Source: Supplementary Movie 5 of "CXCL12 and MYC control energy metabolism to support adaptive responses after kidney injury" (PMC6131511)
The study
The authors film the embryonic zebrafish kidney (pronephros) during normal development and after laser ablation of tubule cells, and test the roles of the chemokine Cxcl12a, its receptor Cxcr4b and Myca.

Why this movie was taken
It measures cell movement during pronephros development, with no injury described. It is a computer model made in Imaris from the RFP signal of pronephric nuclei in a cxcr4b:H2B-RFP; cldnb:GFP embryo, not the raw fluorescence. Red spheres appear to be the modelled nuclei (about 40 tracked); lines are their tracks, coloured by time, blue early through green to later colours (colour bar at lower right). Single 3D view in a grid box; cranial is left. The paper describes tracking over 8 h from 48 hours post fertilization; the printed clock appears to run from 0 to about 8 h 29 min. Scale bar 10 µm. The exact genotype is not stated for this file; the companion Movie 4 shows a cxcl12a (+/-) embryo.

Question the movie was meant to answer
How, if at all, do individual pronephric nuclei move over this period, in what direction, how far and how fast?

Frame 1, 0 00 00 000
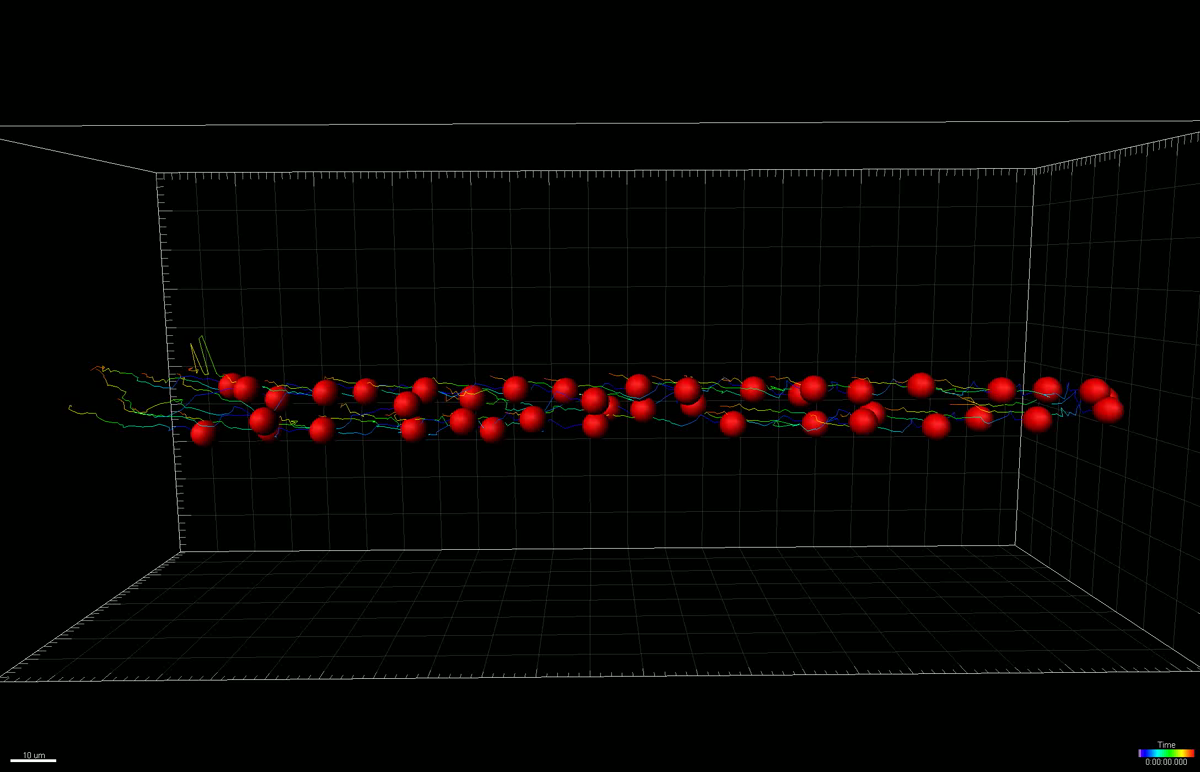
The pronephros is the embryo's working kidney: paired epithelial tubules, one cell layer thick, that carry glomerular filtrate back toward the cloaca, with cilia helping to drive the fluid and the cells reclaiming solutes. At about 48 hours, filtration is just beginning. Earlier work in zebrafish showed that these cells remain joined as a sealed epithelium yet migrate collectively toward the glomerulus, crawling on their basal side, against the direction of urine flow. Here H2B-RFP, driven by cxcr4b, marks nuclei of cells that express the receptor for Cxcl12a. The experiment asks whether each nucleus travels, and how far and fast; the model omits membranes, lumen and surrounding tissue.

At time zero the nuclei lie in two roughly parallel files along about 200 µm of tubule, probably opposite walls with the lumen between them. They are spaced along the whole stretch, with no obvious gap. Nothing has moved yet, but the full tracks are already drawn, and they preview the outcome: early segments begin near the nuclei and later ones generally lie cranial to them, along the tubule axis. The most cranial tracks extend roughly 25–30 µm ahead of the nuclei, allowing for perspective. This suggests collective cranial migration, although drift of the whole embryo could also contribute.

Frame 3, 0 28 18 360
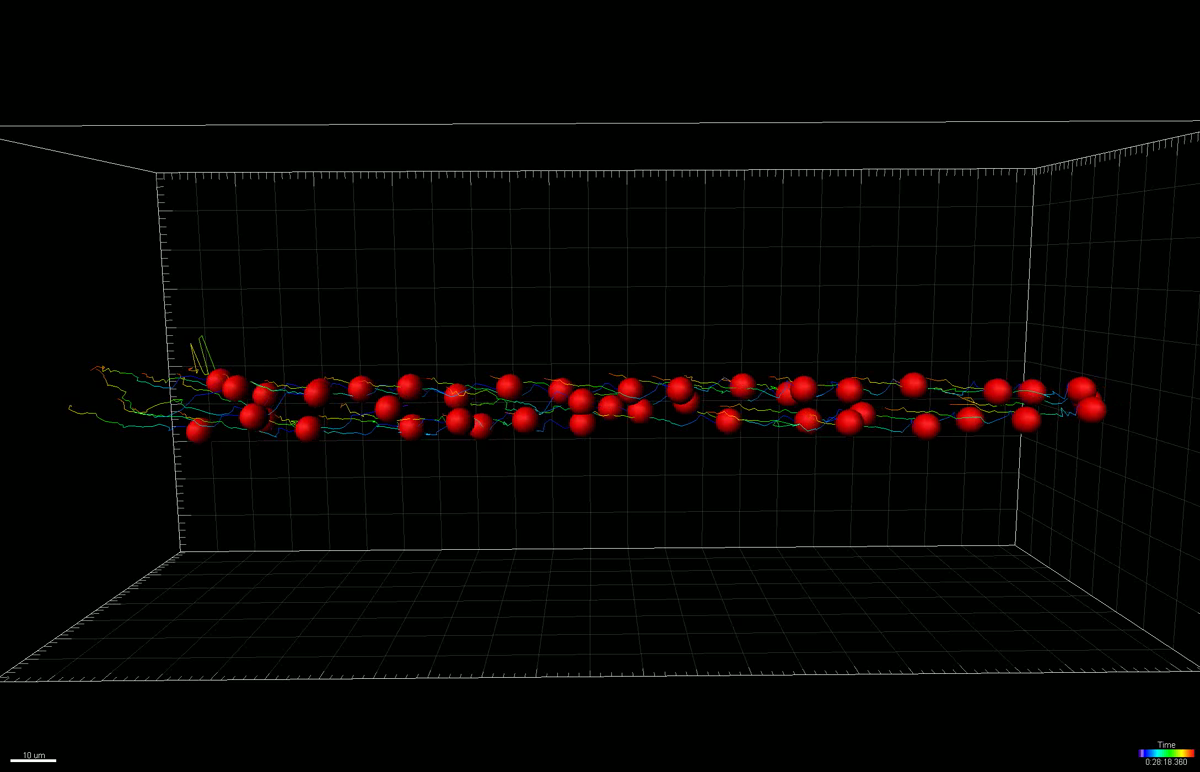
The tubule nuclei have begun moving cranially, toward the glomerulus and against the expected direction of filtrate flow. In 28 minutes nearly every nucleus along both walls shifts the same way, typically by about 2 µm (range roughly 0–4 µm), or some 4–5 µm per hour. The movement builds over both halves of the interval, and the caudal nuclei advance about as far as the cranial ones, so the whole stretch is moving rather than being led from one end.

About half of this advance is not migration. In the raw companion movie of the same embryo, nuclei in the tissue around the tubule also shift cranially by about 1 µm, so the tubule gains only some 2.5 µm per hour on its surroundings; rates read from the model include this shared movement. Close neighbours advance by different amounts, some barely moving while others cover 3–4 µm, which drift cannot explain. The nuclei largely keep their order, as expected of cells joined by junctions, and the uneven steps probably reflect each cell's own basal crawling. The cldnb:GFP membranes in the raw movie advance by the same 2 µm, so whole cells move, not nuclei inside stationary cells. Neither view shows whether Cxcr4b signalling drives the movement.

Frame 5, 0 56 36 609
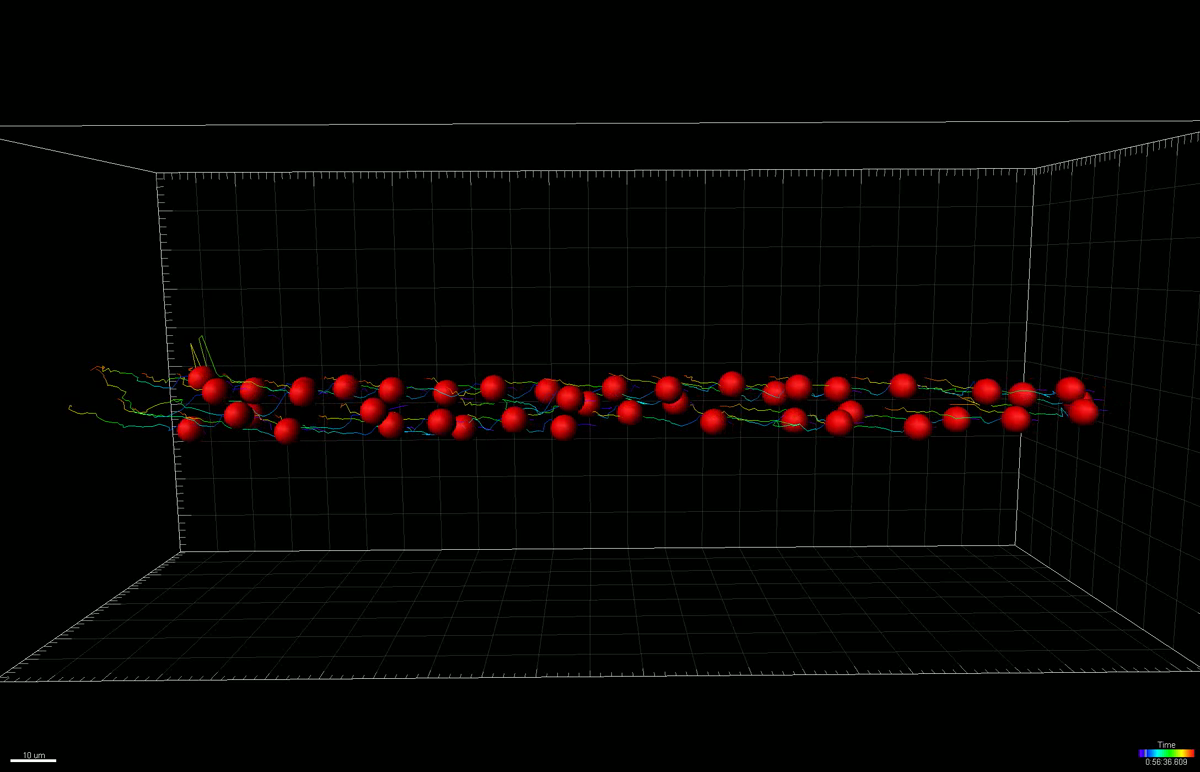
The tubule nuclei keep moving cranially and have sped up. Over these 28 minutes every nucleus I can follow advances, typically by about 3 µm (range roughly 1–5 µm), or some 6 µm per hour. The surrounding tissue again shifts only about 1 µm, so the acceleration belongs to the tubule, which now gains some 4 µm per hour on its neighbours. Both halves of the interval contribute, so this is sustained travel rather than one jerk.

A modest gradient now appears: nuclei in the cranial half gain about 3.5 µm and those in the caudal half nearer 2.5 µm, whereas earlier the two ends kept pace. The surrounding tissue shows a weaker gradient in the same sense, about 1.1 against 0.7 µm, so perhaps a third or so of it may be shared with the trunk. The rest means that the epithelium is stretching slightly along its length, perhaps because cranial cells crawl faster or are pulled from ahead.

Neighbours still advance unevenly, so some nuclei draw together and others separate, but their order holds, consistent with cells that slide forward while staying joined. The tubule's membranes advance about 3 µm in the raw movie, together with the nuclei, so whole cells are moving.

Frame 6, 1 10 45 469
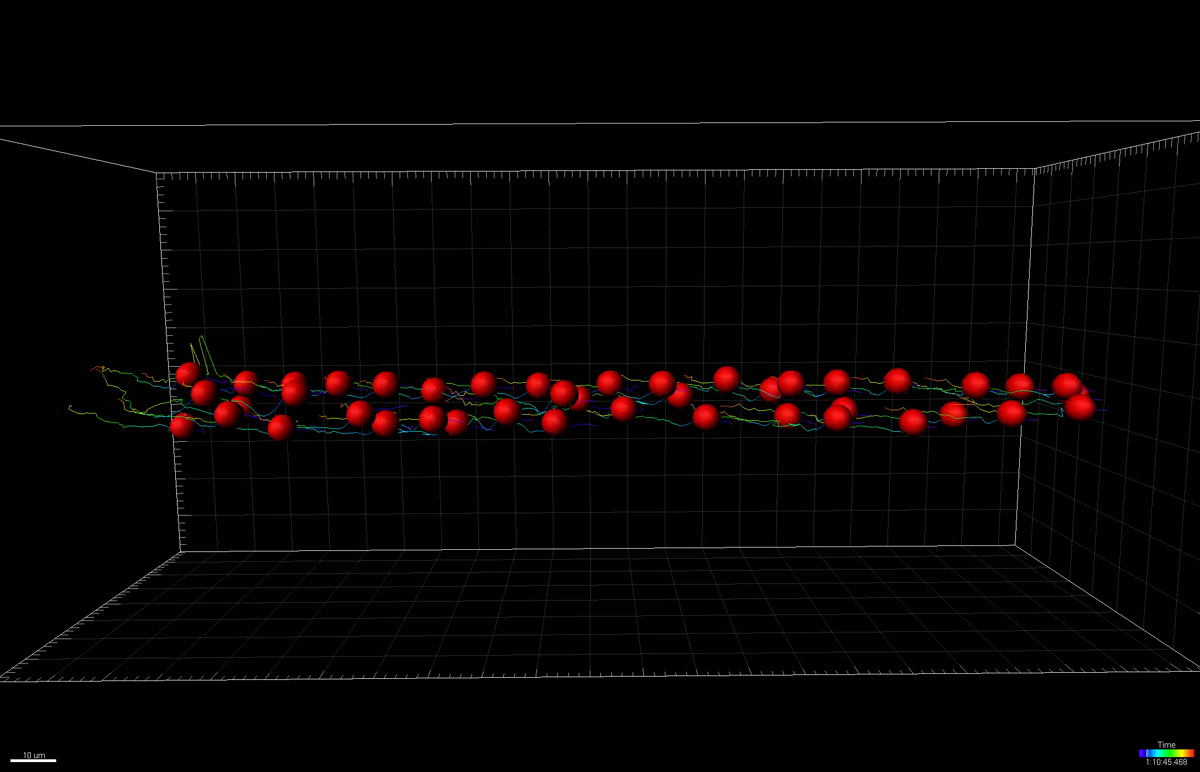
The tubule nuclei keep advancing cranially without clear slowing. In 14 minutes they gain typically about 1.4 µm, or some 6 µm per hour, close to the previous rate; the surrounding tissue accounts for about 0.65 µm of this. The craniocaudal gradient persists and looks steeper: nuclei in the cranial half gain about 1.8 µm and those in the caudal half about 1 µm. The surrounding tissue differs by only about 0.2 µm between its ends, so the epithelium itself is lengthening slightly as it travels, probably because cranial cells crawl faster or are pulled from ahead while junctions pass the tension back.

The steps stay individual. A few cranial nuclei cover nearly 3 µm, while in the caudal half one or two hardly move, yet order along each wall holds.

Almost all nuclei also shift about 1 µm sideways together, and the membranes shift with them, but the tissue around the tubule hardly does. The whole tube therefore moves against its surroundings, perhaps by flexing, or the embryo rolls slightly and displaces structures at different depths differently. Typical nuclei have now travelled about 6 µm, of which nearly 3 µm is shared with the surrounding tissue.

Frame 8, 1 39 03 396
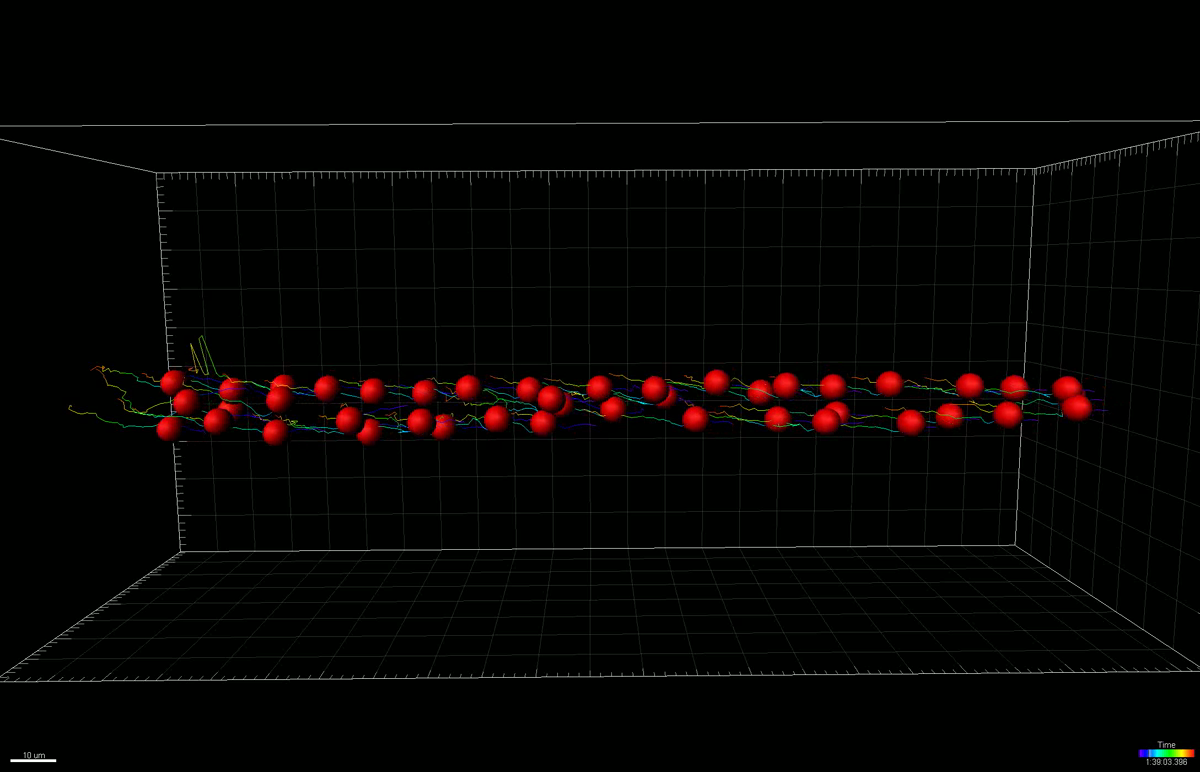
The tubule epithelium keeps travelling cranially, and its two ends are now moving at clearly different speeds. Over 28 minutes nuclei in the cranial half gain typically about 2.6 µm and those in the caudal half about 1.3 µm. The most caudal group manages 1 µm or less, and one nucleus there is essentially still. The stretch therefore lengthens by roughly 2 µm, perhaps 1%, small enough for connected cells to absorb by elongating or adjusting their spacing.

The surrounding tissue advances about 1.2 µm cranially and 0.8 µm caudally, so about a third of this gradient is shared with the trunk; the rest belongs to the tubule. Net of that, the most caudal cells are almost stationary.

The cranial cells take about two-thirds of their advance in the first half and then slow, while the caudal cells creep on at a low rate. Such unevenness could reflect pulses of crawling or pulling from ahead, but one interval cannot show a rhythm.

Neighbours still differ: on one wall a nucleus covers over 3 µm and closes on the one ahead, while another further cranially gains only about 1 µm. Cranial nuclei also shift sideways by about 1.5 µm and caudal ones by only about 0.3 µm, while the surrounding tissue shifts a uniform 0.5 µm, so the tubule itself is bending slightly within the trunk.

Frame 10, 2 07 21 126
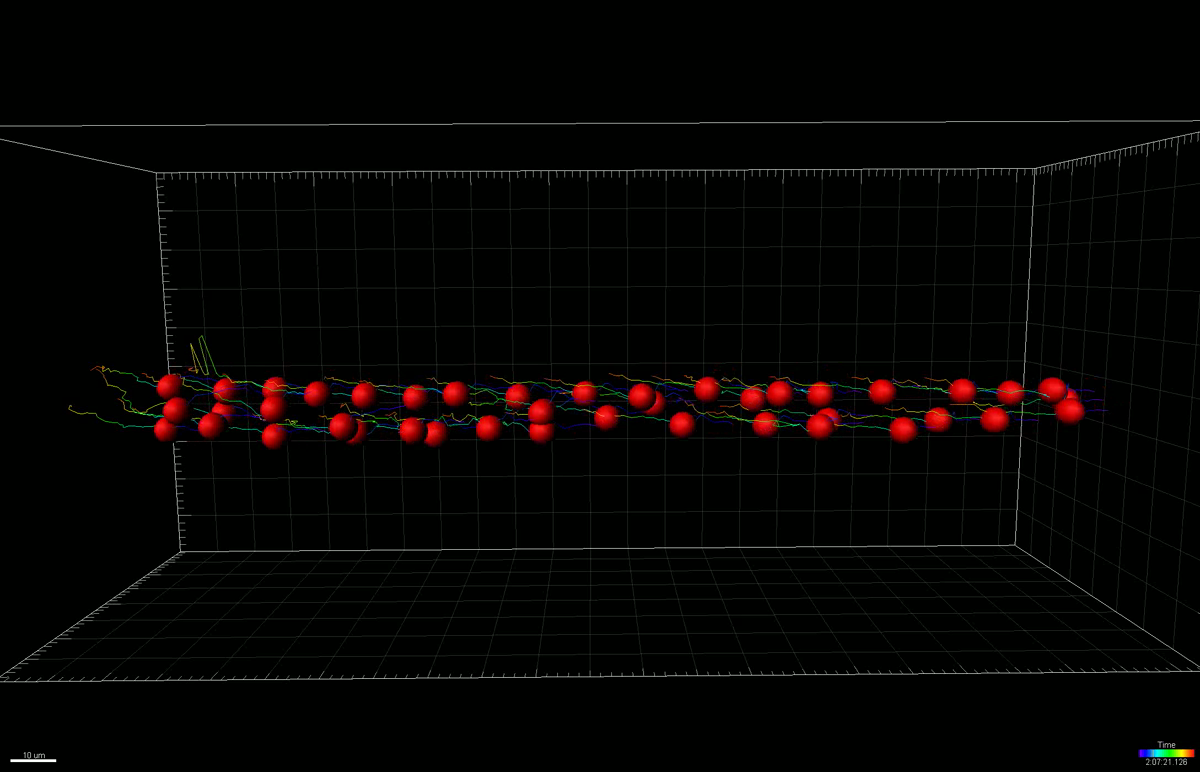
The tubule epithelium keeps migrating cranially, and its two halves now keep pace. Nuclei in each half gain about 1.8–1.9 µm in 28 minutes, while the foremost group manages only about 1.2 µm. The overall rate drops to some 4 µm per hour, with most of the advance coming in the first half of the interval. The two most caudal nuclei are exceptions: they barely move at first and then step forward by about 1.5–2.5 µm.

The tubule stops lengthening and shortens by about 1 µm, so my earlier reading of a persistent stretch looks too simple. The surrounding tissue advances only about 0.6 µm, so the tubule still gains some 2.5 µm per hour on its surroundings, as it did in the previous interval; most of the apparent slowing is in the shared movement. Cells at the front may be meeting more resistance, or caudal cells may follow as tension passes back through their junctions. One interval cannot tell these apart.

Movement remains individual: two nuclei on one wall barely advance while others nearby gain about 3 µm, narrowing some gaps. All nuclei also shift sideways by about 1.3 µm, and the surrounding tissue by about 1 µm the same way, so this is mostly drift of the embryo.

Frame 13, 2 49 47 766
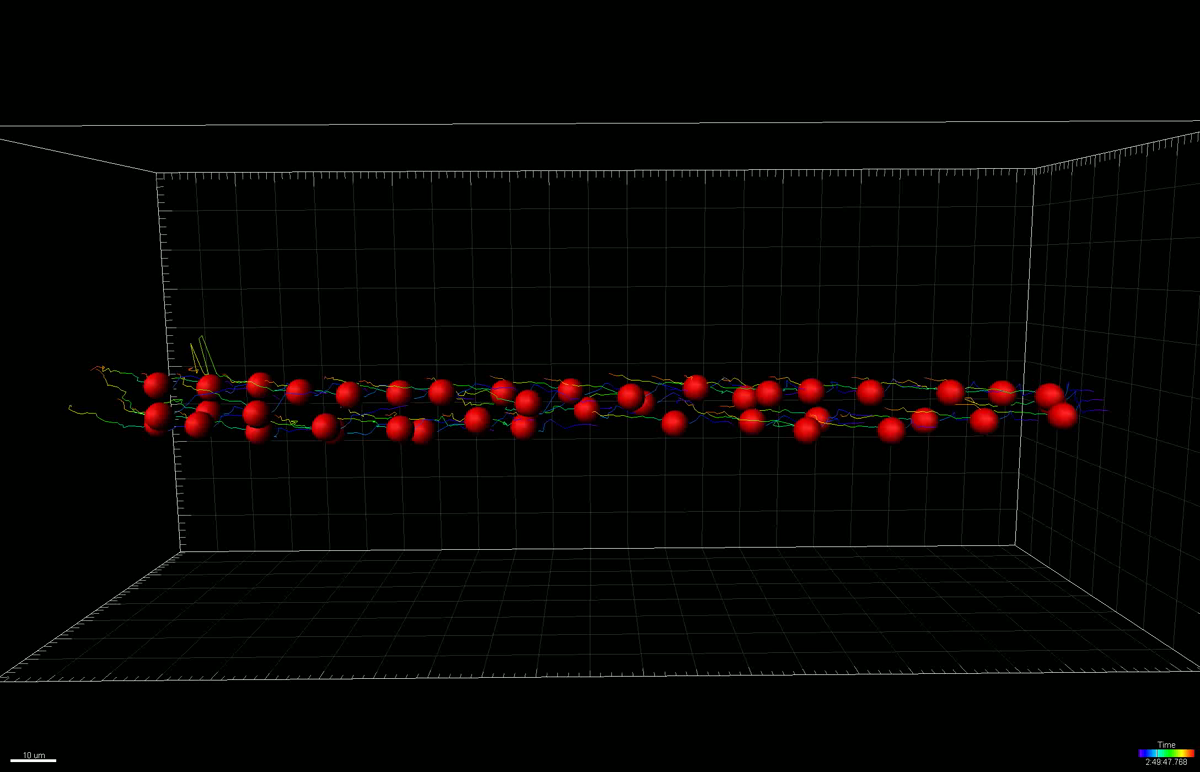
The epithelium keeps migrating cranially at about 4 µm per hour, and its cranial cells are pulling ahead again. Over these 42 minutes nuclei in the cranial half gain about 3.3 µm and those in the caudal half about 2.5 µm, so the even pace of the previous interval was temporary. Cranial nuclei advance throughout, while most caudal ones barely move in the first third and then follow. Repeated lead and lag fits cranial cells moving first and tension passing back through junctions, but crawling pulses in each region could look the same.

Adding the intervals, typical nuclei have now travelled about 13 µm. The surrounding tissue has shifted about 6 µm in the same direction, including some 1.7 µm in this interval, so close to half of the travel is shared movement and about 7 µm is the tubule's own. The membranes in the raw movie have moved as far as the nuclei, so this remainder is migration of whole cells.

Neighbours still differ: one mid-tubule nucleus gains about 4.5 µm while the next one behind it gains about 1.8 µm, widening their gap. The most caudal nucleus on one wall shifts back and forth with little net advance.

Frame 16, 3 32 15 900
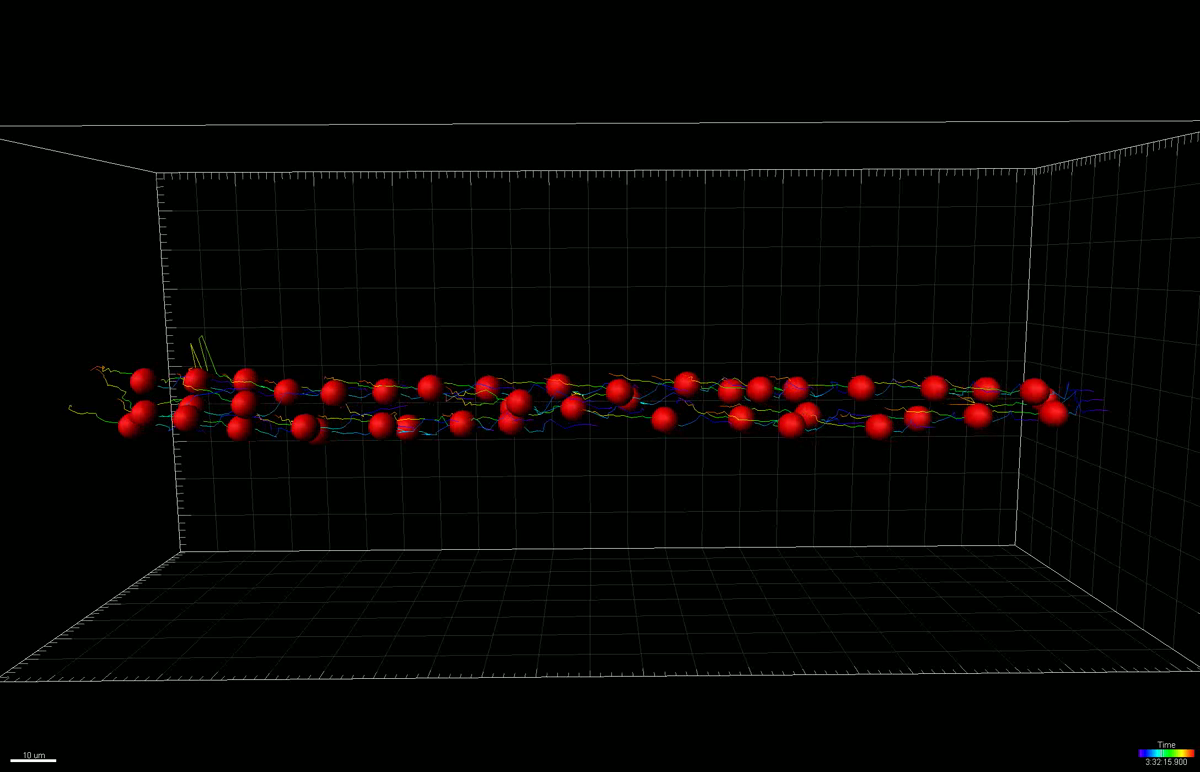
The tubule epithelium keeps migrating cranially at about 4 µm per hour, now more evenly along its length. Over these 42 minutes nuclei in the cranial half gain roughly 3 µm and those in the caudal half about 2.5 µm, so the stretch lengthens only slightly. Cranial nuclei advance steadily throughout. Caudal ones move from the start too, some adding most in the last third, so the lead-and-lag sequence I proposed earlier gets only weak support here.

Individual speeds still vary. One foremost nucleus covers nearly 6 µm at a steady pace and draws clear of a nucleus that began beside it and gains about 3 µm. In the caudal half, the two files also differ: one gains about 3 µm and the other nearer 2 µm. Whole-embryo drift could not produce that, although a slight rotation might. Such sliding between parts of one tube suggests cells crawl semi-independently while their junctions yield or remodel, something nuclei alone cannot show.

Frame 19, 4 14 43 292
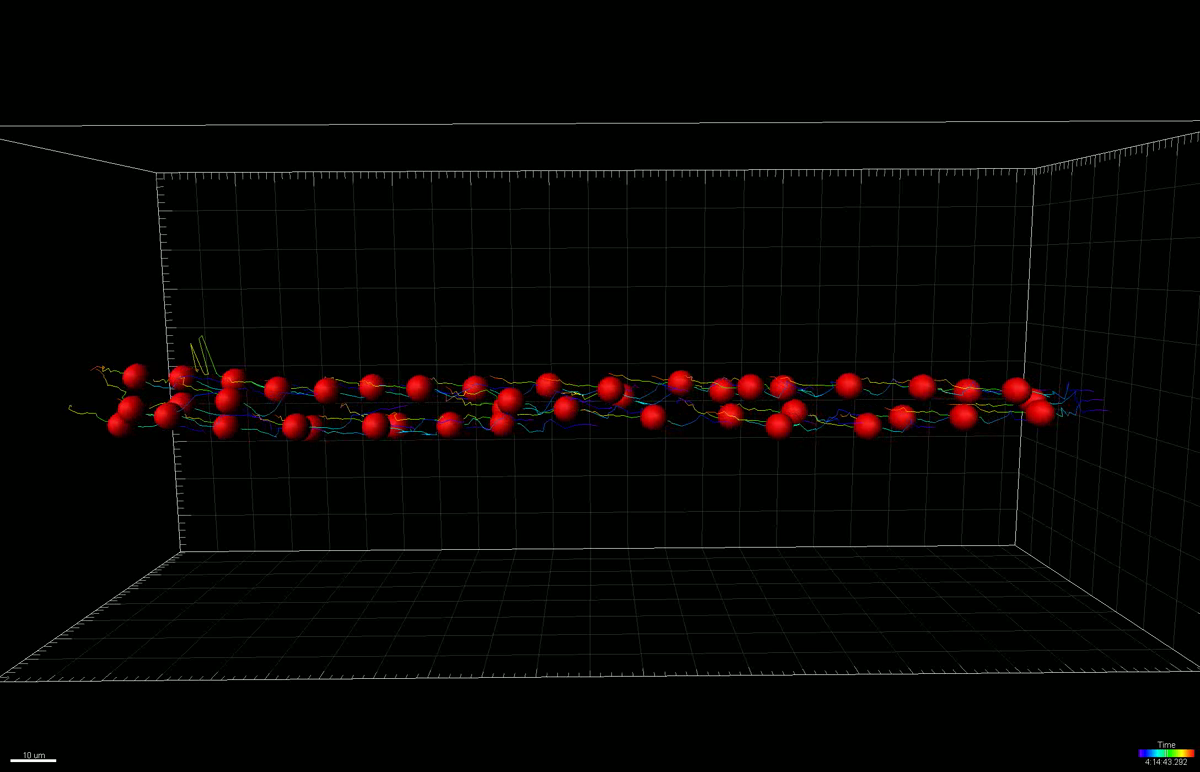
The tubule epithelium keeps migrating cranially at nearly 4 µm per hour, but both ends now outpace the middle. Over these 42 minutes the cranial and caudal ends each gain about 3 µm, with several of the most caudal nuclei nearer 4 µm, while the middle gains a little over 2 µm. The caudal part therefore shortens slightly as the cranial part lengthens. This weakens my idea that caudal cells are mainly towed by tension from the front: towing alone would not make them faster than the cells ahead. They probably also crawl themselves. The surrounding tissue advances about 1 µm at both ends alike, so compression of the trunk is not the cause.

One caudal-half nucleus slips back about 1.5 µm, then recovers and advances roughly 3 µm in the last third, while its neighbour moves steadily forward. That brief reversal could be a cell losing and regaining its hold, or its nucleus shifting inside it; a tracking error is also possible.

Typical nuclei have now travelled about 18 µm. Some 8 µm of that is shared with the surrounding tissue, which leaves about 10 µm of true migration, or nearly 2.5 µm per hour.

